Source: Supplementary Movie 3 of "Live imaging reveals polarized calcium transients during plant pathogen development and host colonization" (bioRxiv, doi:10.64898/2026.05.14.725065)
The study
The authors put a genetically encoded ratiometric calcium sensor, MatryoshCaMP8s, into Phytophthora palmivora and film calcium at successive stages before and during early plant infection.

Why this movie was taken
It covers cyst germination without a host. Swimming zoospores were made to encyst by vortexing, then kept on glass without nutrients at 25 °C in a humid chamber for about 1 h before confocal imaging (63x water objective). A germinating cyst has a round cyst body and a germ tube growing from it. Four panels: top left, jGCaMP8s (brighter when calcium rises); top right, mScarlet-I, the calcium-insensitive reference; bottom left, bright field; bottom right, the jGCaMP8s/mScarlet-I ratio in the magma colour scale (dark purple low, yellow-white high; display scaling is relative). No drug or stimulus is described. The printed clock runs from 0.0 to 61.8 s, roughly 0.4 s per distinct frame. Scale bar 10 µm.

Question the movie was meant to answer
Does calcium change in a germinating cyst over about a minute, and if so, where and when?

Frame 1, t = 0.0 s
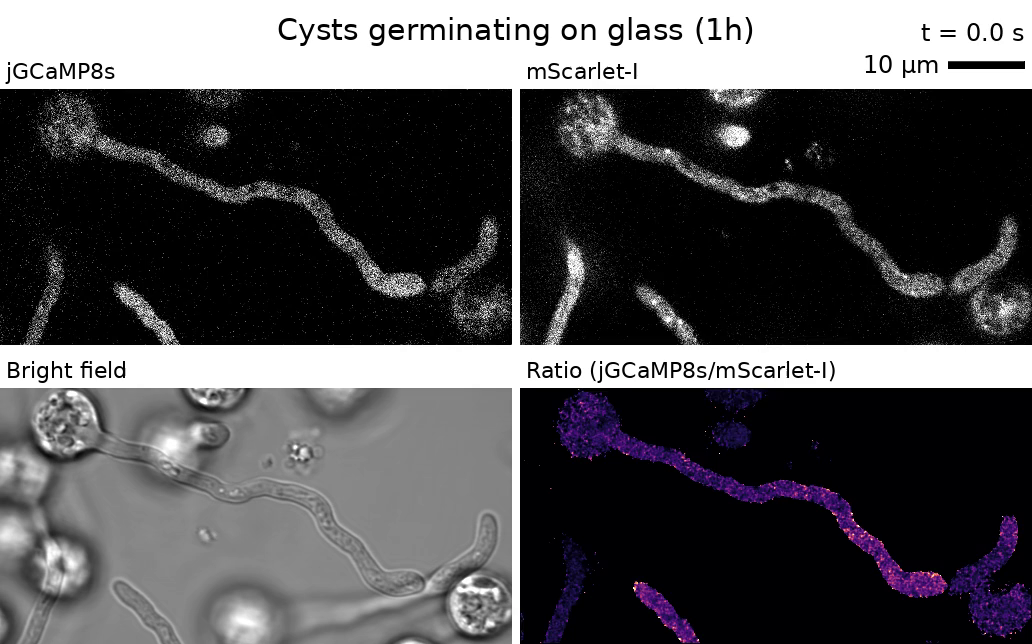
Each *Phytophthora* cyst here is a walled, formerly swimming zoospore that has put out a germ tube to search for a host. With no nutrients on glass, the germling presumably lives on reserves from the zoospore. The tube lengthens at its apex, where vesicles deliver membrane and wall material while turgor drives expansion. In other tip-growing cells, including oomycete hyphae, calcium entry and release near the apex help coordinate secretion and the cytoskeleton, often as a tip-high gradient or as pulses (reviewed for oomycetes in PMC4820453). The sensor fills the cytoplasm, so the ratio to mScarlet-I separates calcium from differences in sensor amount or cell thickness. The recording asks whether calcium is steady or changes without a host, and where.

At the start, the main germling has a granular cyst body and a winding tube about 50 µm long. Its calcium is low to moderate but already polarised: the ratio is about 1.5 times higher in the distal tube and slightly swollen apical region than near the cyst. The swelling is also brighter in mScarlet-I than the shaft behind it, as a thicker stretch of cytoplasm would be, so it is the ratio that shows higher calcium. Neighbouring germlings differ, with one nearby tube end moderately raised and others low, so each probably sets its own calcium level. Bright specks along tube edges are likely ratio noise. One frame cannot tell a standing gradient from a passing transient, or show whether the tube is growing.

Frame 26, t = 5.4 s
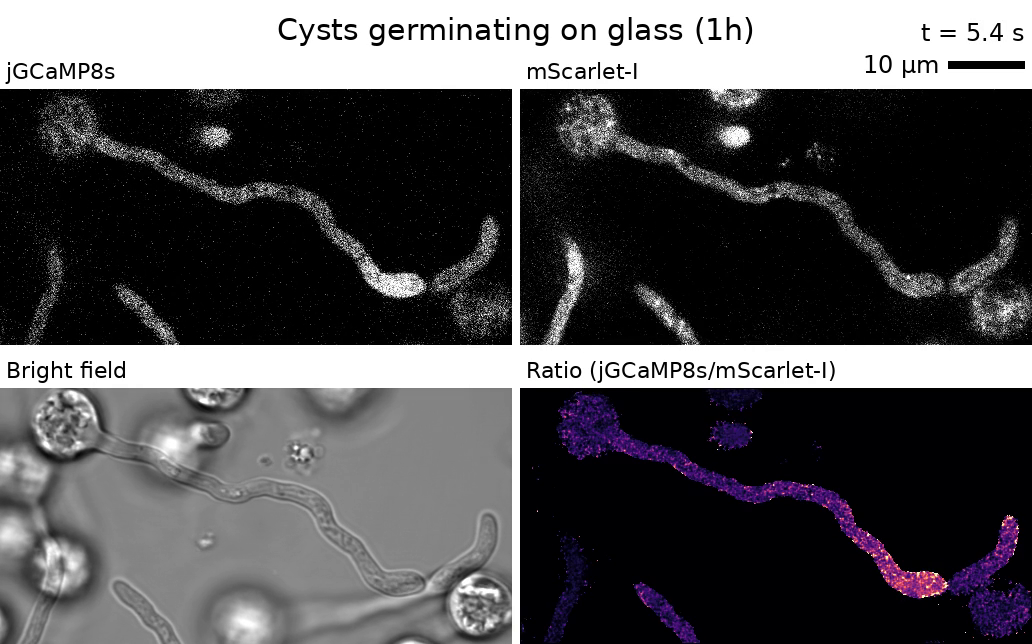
The main germling is now raising calcium at its apex, so the polarity seen at the start includes a changing component and is not just a fixed gradient. Its shaft fires first: about 12 µm behind the tip, a stretch roughly 5 µm long brightens by half near 1.7–2.1 s and recovers within a second, without lifting the apex. The apical swelling stays moderate until about 3.7 s, then its ratio climbs clearly to 5.4 s. jGCaMP8s brightens in both places while mScarlet-I does not, which rules out sensor build-up or thickening. The cyst and proximal tube stay low. Probably channels in the apical membrane admit calcium, perhaps with release from stores, while buffering and pumps limit its spread. The brief shaft burst suggests that the tube behind the tip has its own release or entry sites. jGCaMP8s responds faster than this, so the seconds-long climb likely reflects the cell.

The left lower tube and the small rounded profile beside the main tube each pulse once, near 2 and 3.3 s. The short neighbouring tube brightens toward its free end at 5.4 s, while the right-hand lower tube has dropped from its moderate starting level. Different timing supports cell-autonomous control, though the two closely placed tubes rise together here and could influence each other. Any tip extension so far is under about 0.1 µm, so a link to growth remains untested.

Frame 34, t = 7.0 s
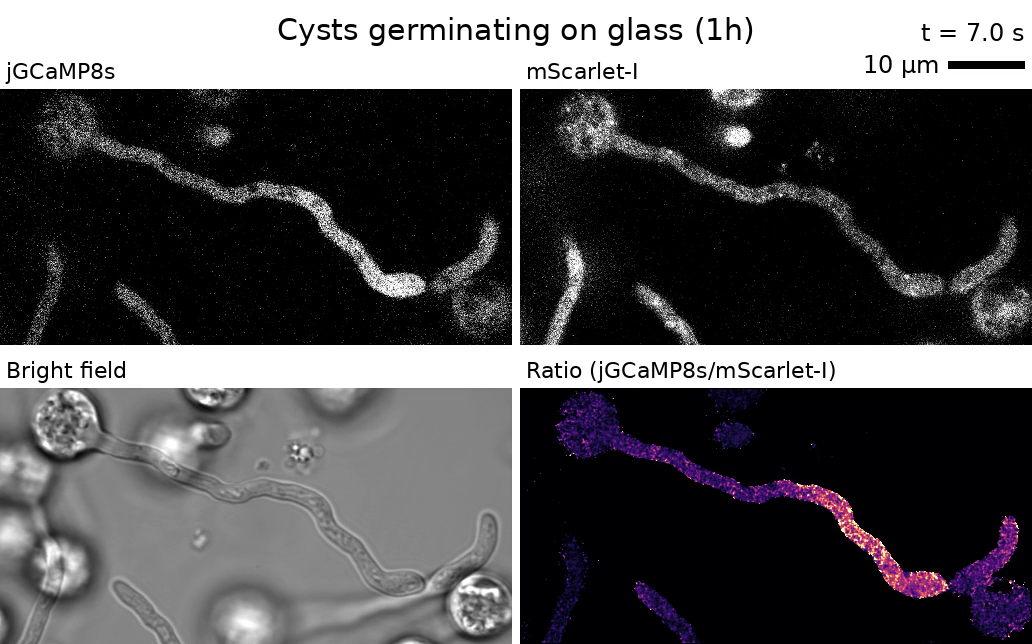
The main germling is now sending calcium back from its apex as a wave. The high-ratio front moves steadily through the distal tube and crosses the upper bend by 7.0 s, covering roughly 15–20 µm in 1.5 s (about 10–13 µm/s). jGCaMP8s brightens along this path without a matching mScarlet-I rise. My earlier suggestion that buffering and pumps confine the rise near the apex now looks wrong.

Simple diffusion of buffered calcium should slow and weaken with distance, but this front stays strong, so it is probably regenerated locally by calcium-triggered store release or by channels along the plasma membrane. The apex eases slightly after about 6 s while the shaft behind it becomes as high or higher, suggesting early removal at the origin. The proximal tube and cyst remain low.

The short neighbour also sends its rise back from its free end. The free end peaks near 6.2 s, and within about 0.8 s of its onset calcium has climbed along the visible tube, weakening on the way; the part next to the main apex, where this tube dips out of focus, still gains more than half. The two cells rise almost together, so this event alone cannot tell independent firing from coupling, but the neighbour's rise starts at its far end rather than beside the main apex, which argues against direct transfer.

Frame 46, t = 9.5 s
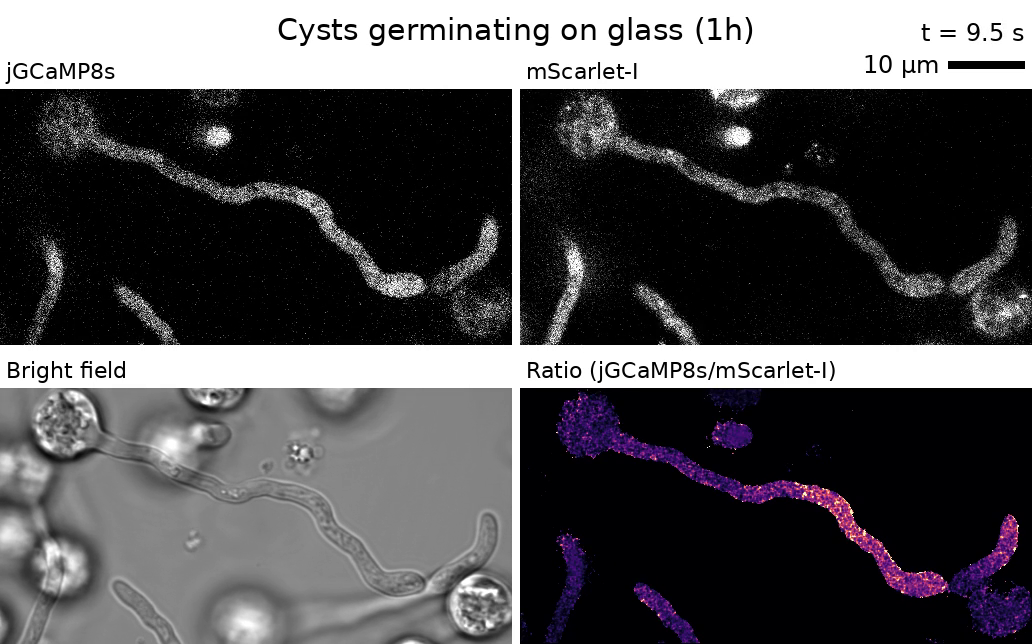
The main germling's calcium wave has stalled near the upper bend, and the cell is now bringing calcium back down. After 7.0 s the strong front gains little ground. Only a weak, graded rise reaches the middle tube, while the proximal tube and cyst stay low. The apex and distal shaft decline slowly, leaving the bend region highest at 9.5 s, with mScarlet-I steady. The region that rose last therefore stays high longest, as expected if pumps clear calcium in the order it arrived. Sensor unbinding could stretch the decay slightly.

The stall weakens my case for fully regenerative spread: release machinery may be restricted to the distal tube, or diffusion may contribute more than I thought.

Neighbours rise on their own schedules. The small rounded profile beside the main tube brightens again from about 8.3 s, and the two lower tubes rise modestly by 9.5 s. The short neighbour's free end climbs again after dipping near 8.3 s, suggesting repeated apical pulses. Tip extension is near the limit of detection, about 0.1 µm since the start.

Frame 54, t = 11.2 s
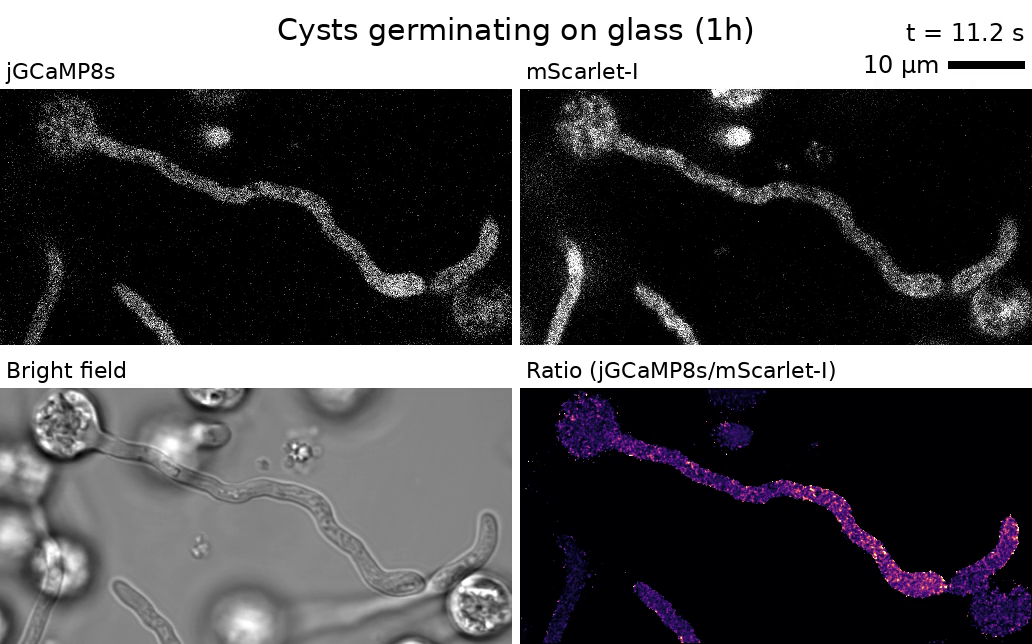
The main germling is clearing calcium along the whole distal tube and returning to a modest tip-high pattern. The upper bend, highest at 9.5 s, fades in place over about 1.7 s. By 11.2 s the apical swelling is at least as high as the bend, while mScarlet-I holds steady. The proximal tube and cyst show no matching rise, so the calcium is probably removed locally by pumps into stores or out of the cell, rather than simply draining toward the cyst.

The apex falls little over the same interval, perhaps because low-level entry there offsets removal. This qualifies my clearance-order idea: the region that rose last stayed high only briefly, and the apex seems to settle on a raised baseline.

The left lower tube drops quickly to very low calcium, while its right-hand counterpart and the short neighbour's free end stay modestly raised. The germlings therefore remain out of step, and tip extension is still only about 0.1 µm since the start, too little to relate to the pulses.

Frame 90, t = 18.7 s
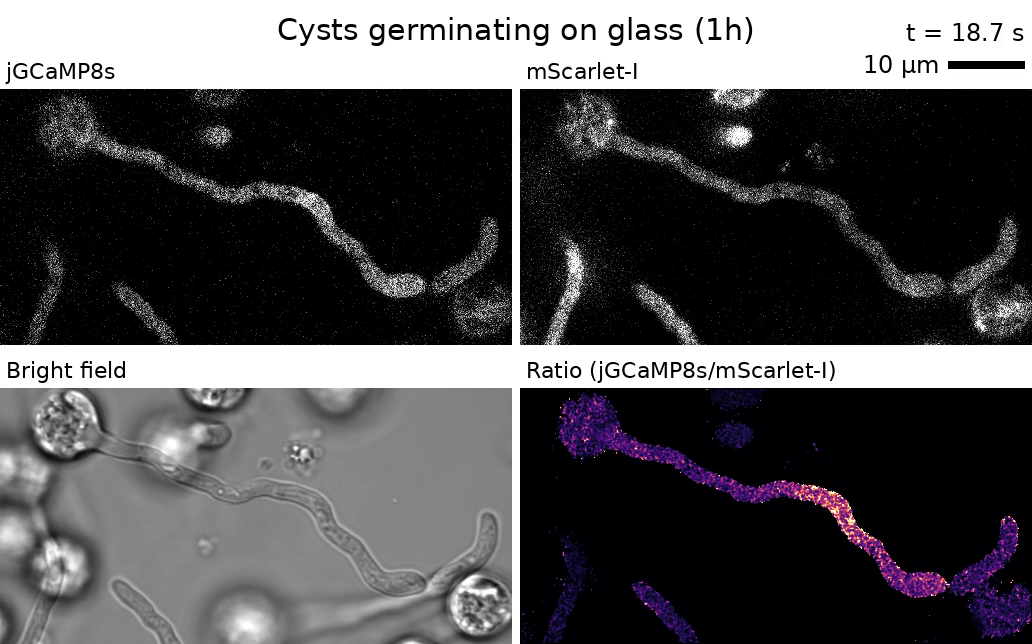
The main germling has started another calcium rise, this time in the tube shaft rather than at the tip. From 11.2 to 17.4 s it holds a modest tip-high level, apart from a weak rise in the shaft near 14–14.5 s. At 18.2 s a stretch at and just distal to the upper bend, about 14–18 µm behind the apex, jumps, and by 18.7 s it is strongly raised over roughly 10 µm, while mScarlet-I there does not brighten. The apex stays moderate. Had a wave just left it, the slow apical decay seen earlier should have kept it high, so a subapical origin is likely. The bend probably has its own store release or membrane channels, and its machinery has recovered by 11–12 s after the first wave arrived. Together with the brief shaft burst near 2 s, this shows that the tip is not the only place that can fire.

The short neighbour raises calcium along its whole visible tube between about 12.4 and 14.9 s, starting at its free end, then recovers. The main apex shows no matching rise despite their closeness. Three tips have now advanced measurably, by about 0.1 to 0.2 µm, while tube walls stay put: the main apex, the right-hand lower tube and the short neighbour. These tubes are therefore growing, slowly, during the pulses.

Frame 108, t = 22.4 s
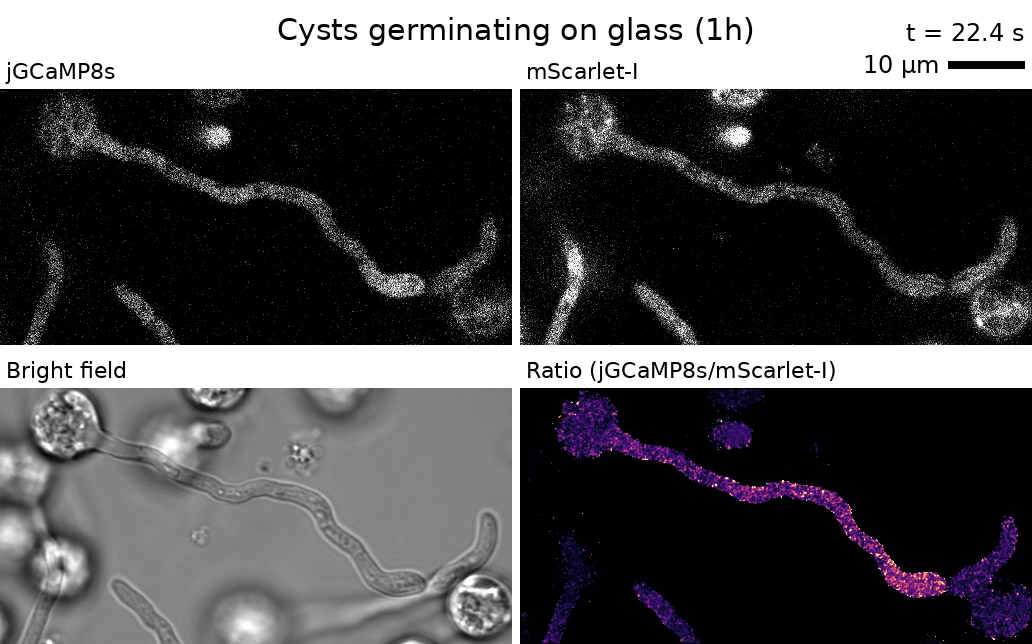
The main germling ends its shaft rise where it began, and tip-high polarity returns. The upper bend stays strongly raised to about 19.1 s, then fades in place. By 20.3 s it is only moderate, and by 22.4 s the apical swelling is again the highest region, with mScarlet-I little changed. No strong front travels to the apex or cyst, so this event looks like a local burst, unlike the first wave. Fast local pumping, perhaps with nearby release sites still refractory, probably stopped it spreading. The middle tube rises weakly around 20-21 s, which could be residual calcium diffusing from the bend. The apex is at most slightly higher at the end, too little to call a new pulse.

The small rounded profile beside the tube rises from about 20.3 s without a matching mScarlet-I gain, after clear rises near 3.3 and 9.5 s. The unequal gaps show repeated firing without a fixed rhythm. The right-hand lower tube also pulses near 21.5 s and then falls. The short neighbour drifts lower. The right-hand lower tube's tip has now advanced about 0.25 µm, so growth continues.

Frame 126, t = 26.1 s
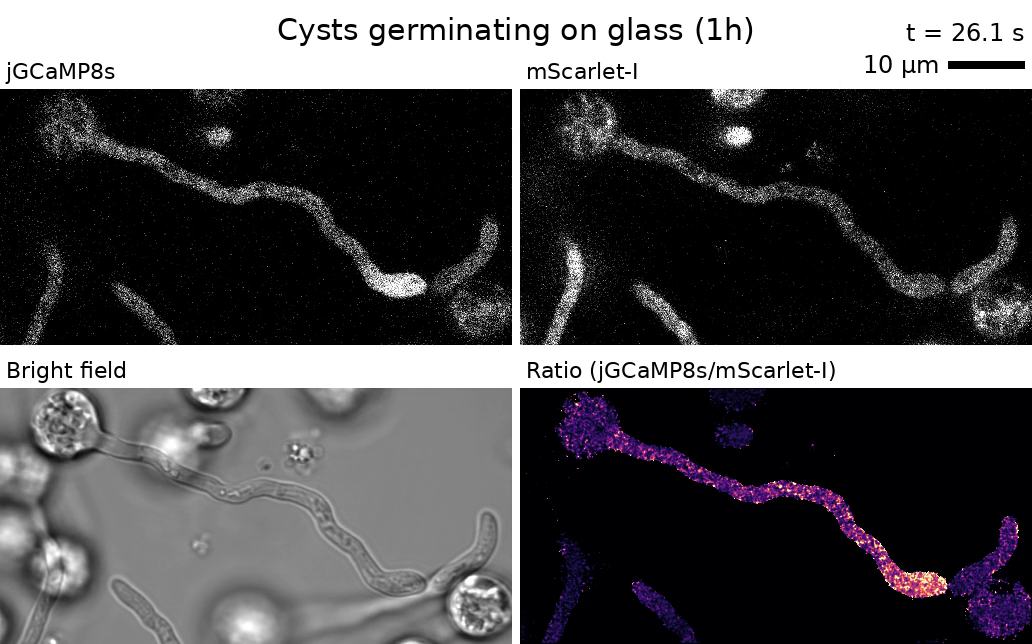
The main germling has begun a second strong calcium rise at its apex, so tip firing is repeatable. From 22.4 to 24.9 s it holds a modest tip-high level. The apical swelling then edges up and climbs steeply between 25.3 and 26.1 s, while mScarlet-I there stays flat. About 20 s separate this rise from the first, whereas the shaft burst came between them without lifting the apex strongly. Tip and shaft therefore probably have separate triggers. A likely sequence is that apical channels open, possibly amplified by store release. At 26.1 s the strong rise is still largely within the swelling, so it is too early to tell whether another wave will follow.

The short neighbour fires at its free end by 22.8 s and largely recovers by 24.0 s, supporting brief, repeated apical pulses. Its part nearest the main apex stays low, giving no sign that it triggered the main tip. The left lower tube rises around 23.6–24.0 s, then falls, and the small rounded profile returns to low calcium. The right-hand lower tube's tip has advanced about 0.3 µm and the other two about 0.2 µm, so slow growth accompanies these pulses without yet being tied to them.

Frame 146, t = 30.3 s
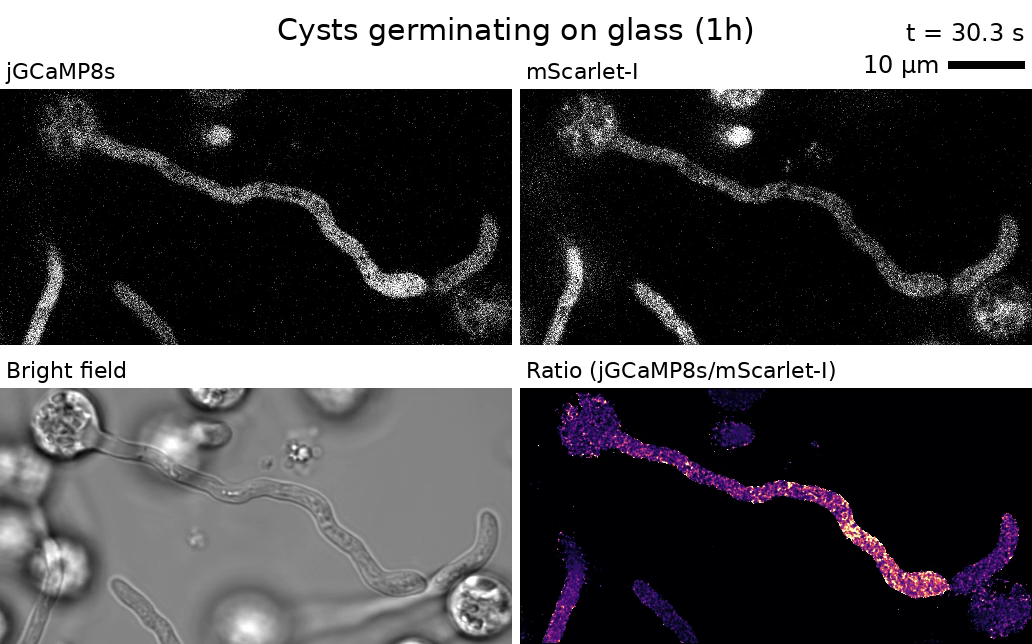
The main germling's second apical rise spreads back part of the way and fades, and then the shaft fires again. The apical swelling stays high to about 27.4 s while calcium extends some 12–14 µm down the distal tube, stopping short of the upper bend. By 28.2 s this spread is already weaker, and by 29.4 s it has receded toward the apex. Tip firing therefore does not always launch a full wave; local release sites were probably less ready this time, or the apical input was smaller.

Between 29.4 and 30.3 s, a segment roughly 10 µm long just distal to the upper bend rises sharply without an mScarlet-I gain. Calcium there was only modest just before, which favours a fresh subapical burst, although residual calcium from the tip could have primed it. Part of this stretch had been lifted by the tip rise only about 2 s earlier, so its release machinery can respond again within a few seconds and no long recovery time is needed.

The small rounded profile pulses near 29 s and the left lower tube rises by 30.3 s, while the right-hand lower tube stays low. The short neighbour rises weakly near 29 s, this time first beside the main apex rather than at its free end. Slow tip growth continues, to about 0.35 µm in the right-hand lower tube.

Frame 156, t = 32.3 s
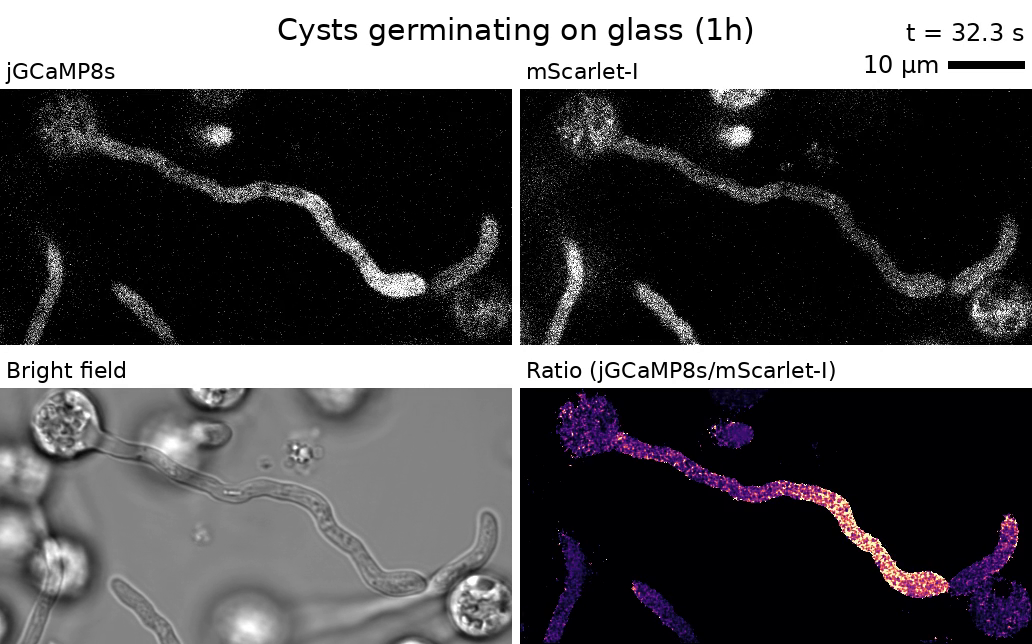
The main germling's shaft burst now grows into a rise across the whole distal tube, so a subapical site can recruit its neighbours. Between 30.3 and 31.1 s, high calcium spreads from just distal to the upper bend in both directions, at roughly 10 µm/s, filling the bend and reaching the apical swelling. The distal tube then stays high to 32.3 s, with mScarlet-I steady. My local-burst picture from the 18.7 s rise therefore does not hold for every shaft event.

The apex was already raised, so it may have been recruited by the spreading calcium or have fired on its own. Leftover calcium from the recent tip pulse could have sensitised nearby channels and stores. Toward the cyst, the strong rise again fades just past the bend, near where the first wave stalled, which supports release machinery concentrated in the distal tube.

The short neighbour's free end rises by 31.9–32.3 s while its part nearest the main apex stays low. The left lower tube peaks near 30.7 s and is falling, and the small rounded profile rises again by 31.5–32.3 s. The tips go on growing slowly.

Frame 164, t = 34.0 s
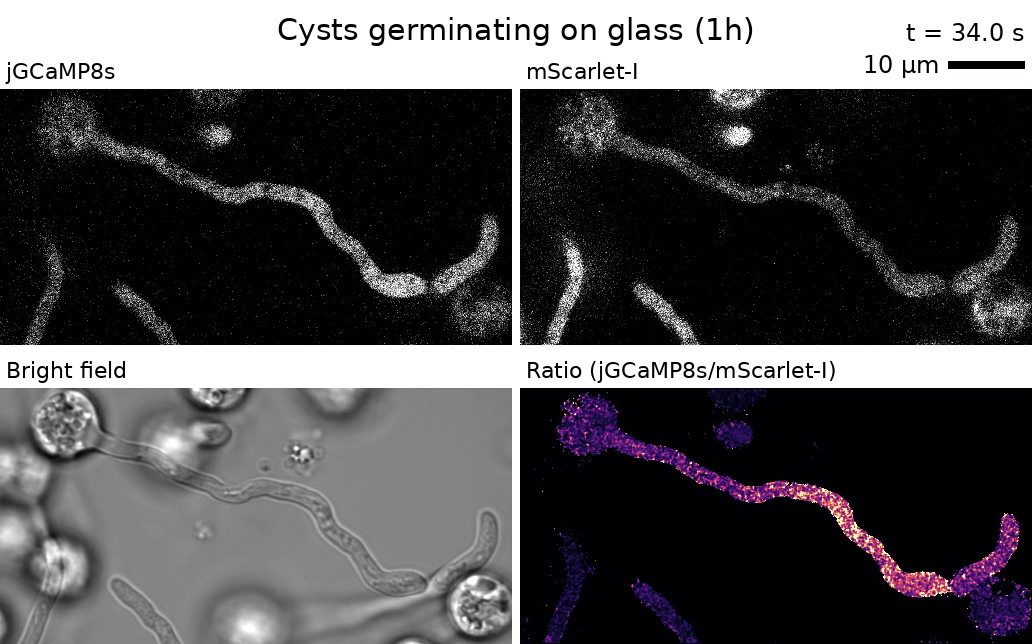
The main germling is now clearing calcium from its whole distal tube, while a weaker rise creeps toward the cyst. The shaft and apical swelling fall from their 32.3 s level but are still clearly raised at 34.0 s, with mScarlet-I steady. On the cyst-facing side of the bend, calcium keeps rising slowly and in a graded way, gaining only a few micrometres over these seconds, and the cyst stays low. That fits buffered calcium diffusing out of a release-competent distal zone, unlike the fast fronts seen earlier. The slow, fairly even fall suggests pumps acting along the tube, perhaps against continuing entry at the tip.

The short neighbour fires twice, from opposite parts of its tube. Its free-end rise at 32.3 s is already fading at 32.7 s, when the stretch next to the main apex jumps on its own; by 33.2–33.6 s calcium fills the visible tube from there and persists at 34.0 s. This neighbour therefore also has a subapical initiation site. The jump comes beside a main apex that has been high for over a second, so influence between the cells cannot be excluded, although the main apex's strong rise near 26 s had no such follower.

The left lower tube and the small rounded profile settle back toward low calcium, and the right-hand lower tube shows at most a small rise.

